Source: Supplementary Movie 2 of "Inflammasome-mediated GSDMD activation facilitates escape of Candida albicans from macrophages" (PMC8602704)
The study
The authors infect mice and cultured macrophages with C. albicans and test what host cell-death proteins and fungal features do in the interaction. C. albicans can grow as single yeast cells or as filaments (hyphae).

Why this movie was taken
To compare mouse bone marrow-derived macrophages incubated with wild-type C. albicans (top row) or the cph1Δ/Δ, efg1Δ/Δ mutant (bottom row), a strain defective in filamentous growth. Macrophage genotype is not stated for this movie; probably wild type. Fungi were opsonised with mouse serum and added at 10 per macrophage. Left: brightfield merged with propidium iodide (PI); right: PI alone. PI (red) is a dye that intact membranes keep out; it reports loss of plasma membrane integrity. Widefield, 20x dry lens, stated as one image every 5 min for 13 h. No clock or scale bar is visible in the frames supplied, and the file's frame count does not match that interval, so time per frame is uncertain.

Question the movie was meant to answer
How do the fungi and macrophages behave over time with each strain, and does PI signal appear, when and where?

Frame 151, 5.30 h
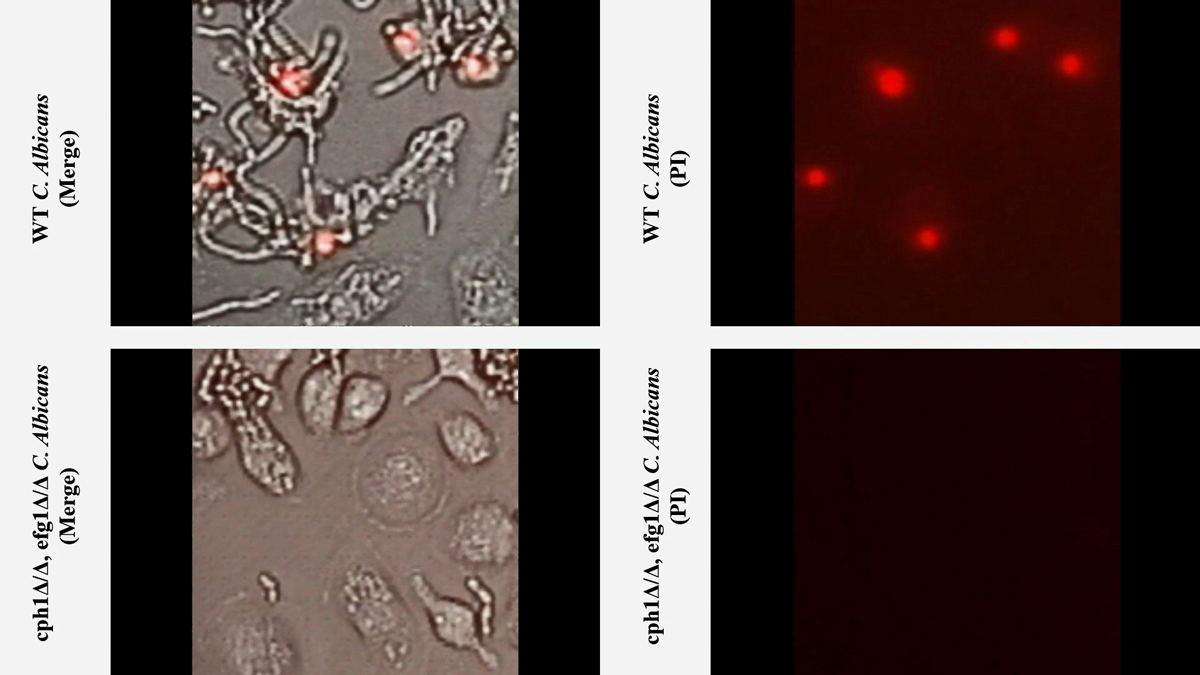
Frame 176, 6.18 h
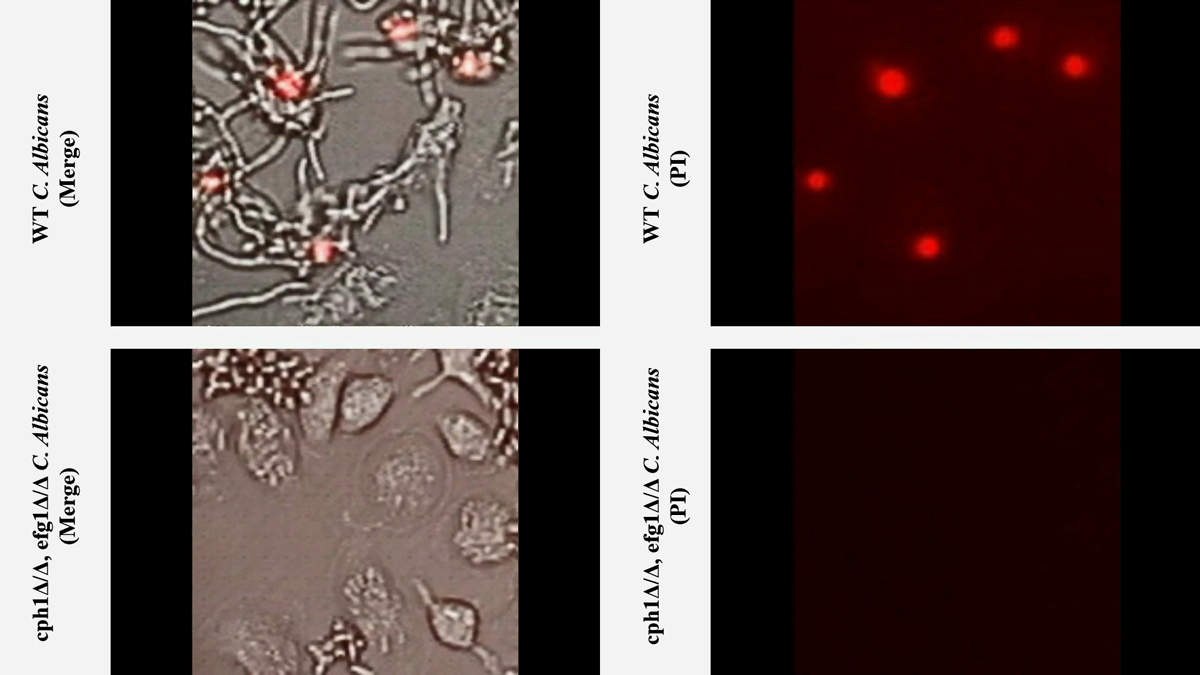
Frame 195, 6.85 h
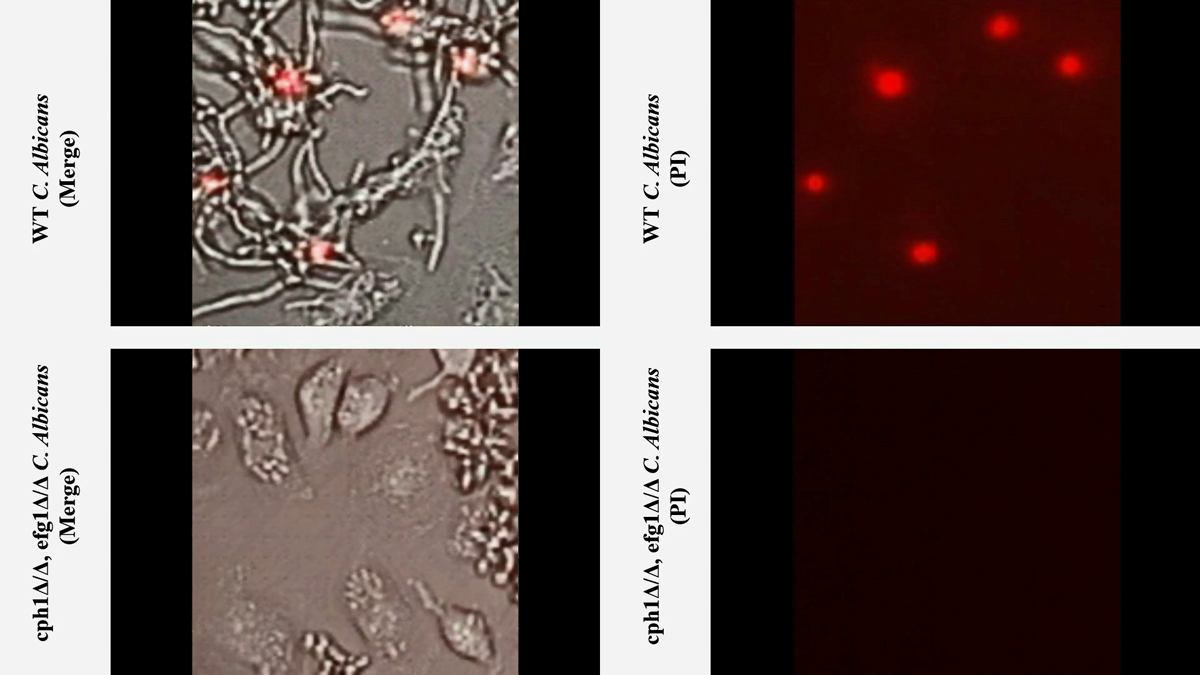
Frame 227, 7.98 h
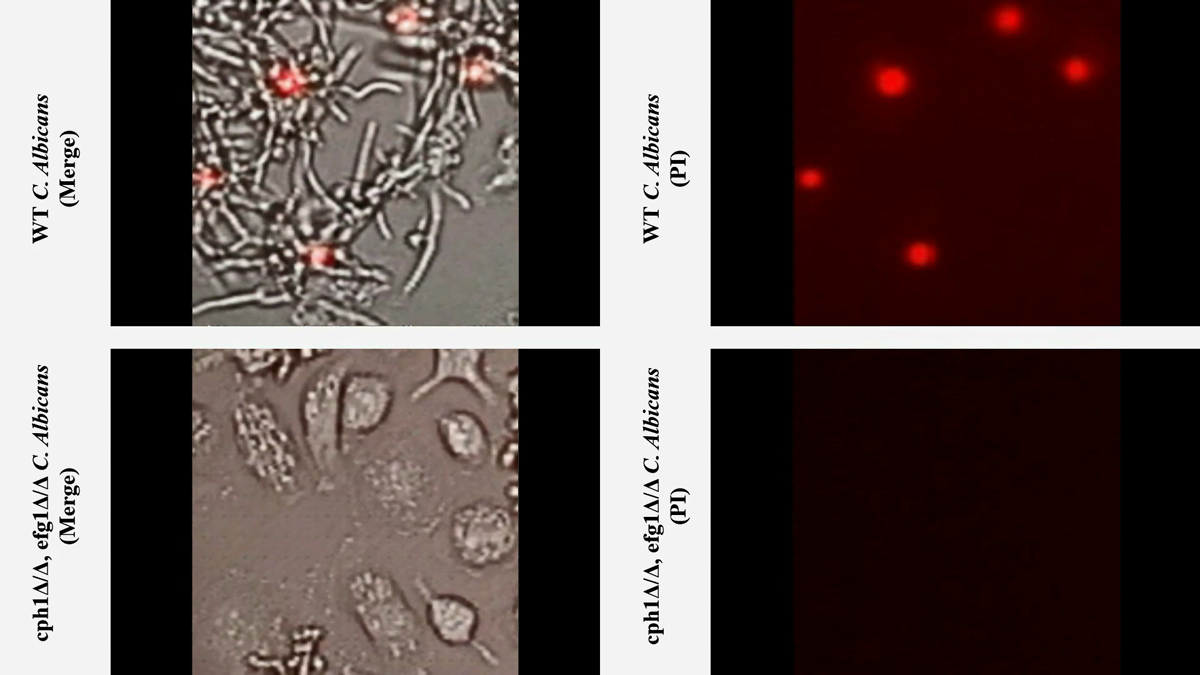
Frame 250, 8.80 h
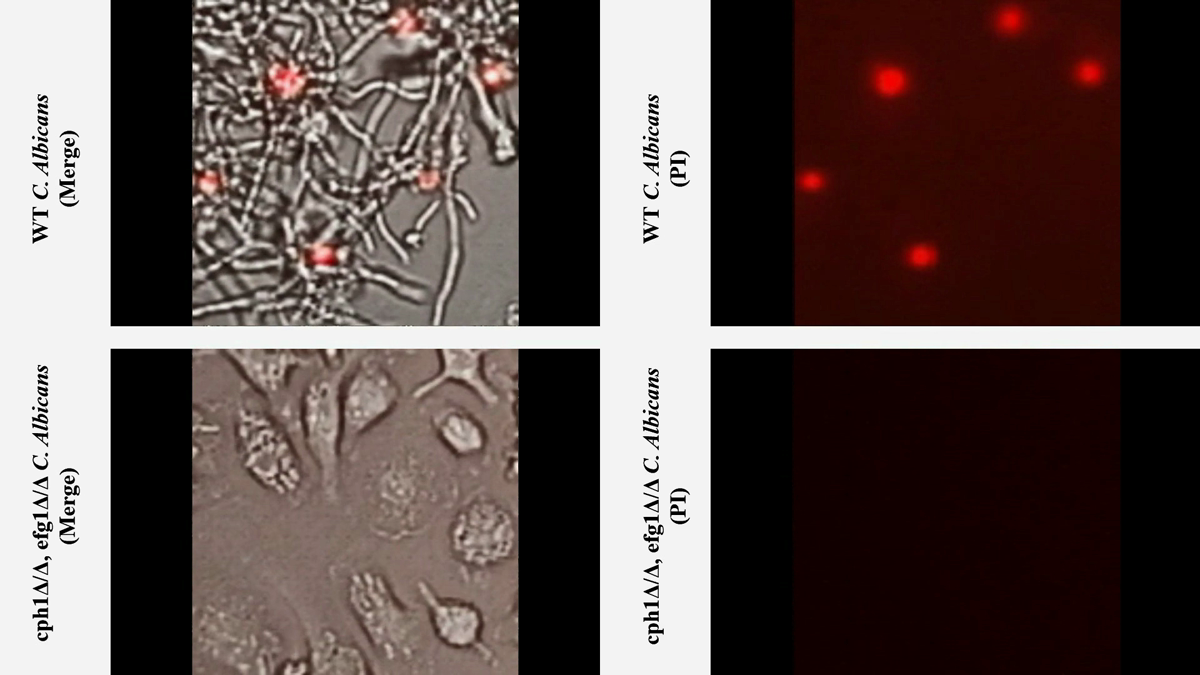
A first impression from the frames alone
A macrophage tolerates a hypha leaving its body and extreme stretching for about four hours without admitting PI. Seen: after the bridge reaches it at about 4.1 h it elongates along the filament by 4.8 h. A second hypha extends out past its margin and keeps lengthening. It thins to a sleeve and excludes PI until about 8.7 h. Known: membranes can be repaired by ESCRT, and actin cuffs can seal hyphae. Inference: the hypha may leave inside a tight membrane sleeve or through a resealed breach. Brief leaks below PI detection cannot be excluded.

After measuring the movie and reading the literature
Macrophage stays PI-negative with a hypha sticking out
One macrophage kept out a membrane-damage dye for about four hours after a fungal filament came to stick out of it; the filament was exposed as the cell drew its thin edge back, but whether membrane still covered the filament was not tested.

Untested first: nothing in these movies labels membrane, actin or repair machinery, so how the barrier held is unknown. The strongest kept claim is that 1 of 1 macrophage followed frame by frame stayed PI-negative for about 4 h with a hypha projecting; 5 others picked by eye did so for roughly 1 to 4 h, and several cells did not.

The followed cell is full of Candida. A rod points toward its lower edge and lies inside a thin lamella, whose outline is seen beyond the tip up to frame 131. When the hypha of a neighbouring, dying macrophage reaches it, the cell pulls itself along that filament to about twice its length. The lamella disappears and the rod hangs out. The tip stays within several pixels (219-225 before, 220 after), so the edge withdrew past it. Against a cleaner statement, the tip had been creeping forward before, drift was not corrected, and the tracker failed on one frame. The hypha then lengthens by about 93 px, which fits a membrane sleeve or a naked hypha gripped at a sealed neck. I lean to a sleeve, at about 50%. Tear and repair has no direct support, but a brief leak cannot be excluded.

The dye result is solid. Red over the body after exit (4.8 +/- 1.1, PI panel) equals that before (5.0 +/- 1.6), then steps to about 141; the neighbour's death is caught by the same measure. The interval is about 117 frames, 4.1 h. The clip has static ends, at least 17 misplaced frames and a lagging PI panel. Frame 246, red before two dark frames, is misplaced. Matched to Fig. 4e, exit is near 3.9 h and PI near 8 h. That the PI spot, 35 px from the bunched body, is this cell's nucleus is inferred.

PI-negative projection repeats in Movie 3 with wild-type and candidalysin-mutant fungus. Counter-cases: two early deaths here with only short filaments, and in Movie 3 a wild-type and a Gsdmd-/- cell that took PI before long hyphae projected. Retraction as the mode of exit was followed in one cell only.

The paper prints this cell in Fig. 4e without comment in the text read, plots escaped hyphae and PI separately, and its authors describe PI-negative stretching for the mutant, while the text and Fig. 4j tie escape to a broken membrane. No other paper was opened in full; partly external hyphae with actin cuffs are known from an abstract. This is a new case of a known kind, and a caution that a hypha seen outside does not by itself show a breached cell.

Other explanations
1. Naked exit through a partly open phagosome with a sealed neck, no cytosolic breach: about 30%. For: frustrated phagosomes with actin cuffs are reported (abstract). Against: the hypha began inside the cell outline. Not separable from a membrane sleeve here.

2. True breach with ESCRT or other resealing: about 12%. For: reported in epithelial cells (abstract). Against: no PI step at exit and exit coincided with edge retraction. A brief leak below detection, or between 5 min images, is not excluded.

3. The cell was already permeable but PI was hidden or out of focus: about 4%. Against: later staining by the same measure is clear.

4. The PI spot belongs to another cell, so the death time is unknown: about 3%. It would leave the PI-negative interval up to then intact.

5. Hypha from an extracellular yeast on the cell: about 1%, against by tracking back; lying above or below the cell cannot be excluded in widefield.

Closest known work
Nearest paper opened: PMC8602704, the source itself. Same cells and dye; it prints this cell PI-negative with its hypha out and states PI-negative stretching for the candidalysin mutant. Left as new: only a per-cell interval (about 4.1 h, one cell) with wild-type fungus, and exit by edge retraction in that one cell.

Not opened, abstracts only (two reads were refused at the call limit): PMC5897098, partly engulfed hyphae with an F-actin cuff, but entering from outside; PMC8053999, folding of hyphae; PMC10581180, phagolysosome expansion; PMC8755444, ESCRT repair in epithelial cells; PMC6134096 and PMC6189146, phagosome damage and candidalysin lysis. PMC4888881, single-cell live imaging of inflammasome and pyroptosis, also abstract only, may hold per-cell timing. Their full texts could contain the same observation, so novelty is not established.

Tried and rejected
A transient PI leak at frame 246: rejected, the frame matches 251-254 and is out of sequence. A faint PI rise at exit: none. Extracellular-yeast origin: tracking back argues against it. Absolute growth rate: not given, because printed scale bars conflict with the Fig. 3c caption (10 against 20 um). Tip values after frame 245 discarded (tip leaves the window) and frame 132 (tracker failed). A strict search for near-identical frames separated by a different one found only 3 pairs, so the out-of-order count rests on the nearest-frame test of a check. A check ran out of memory. No calls remain for drift correction, a census of cells or further reading.

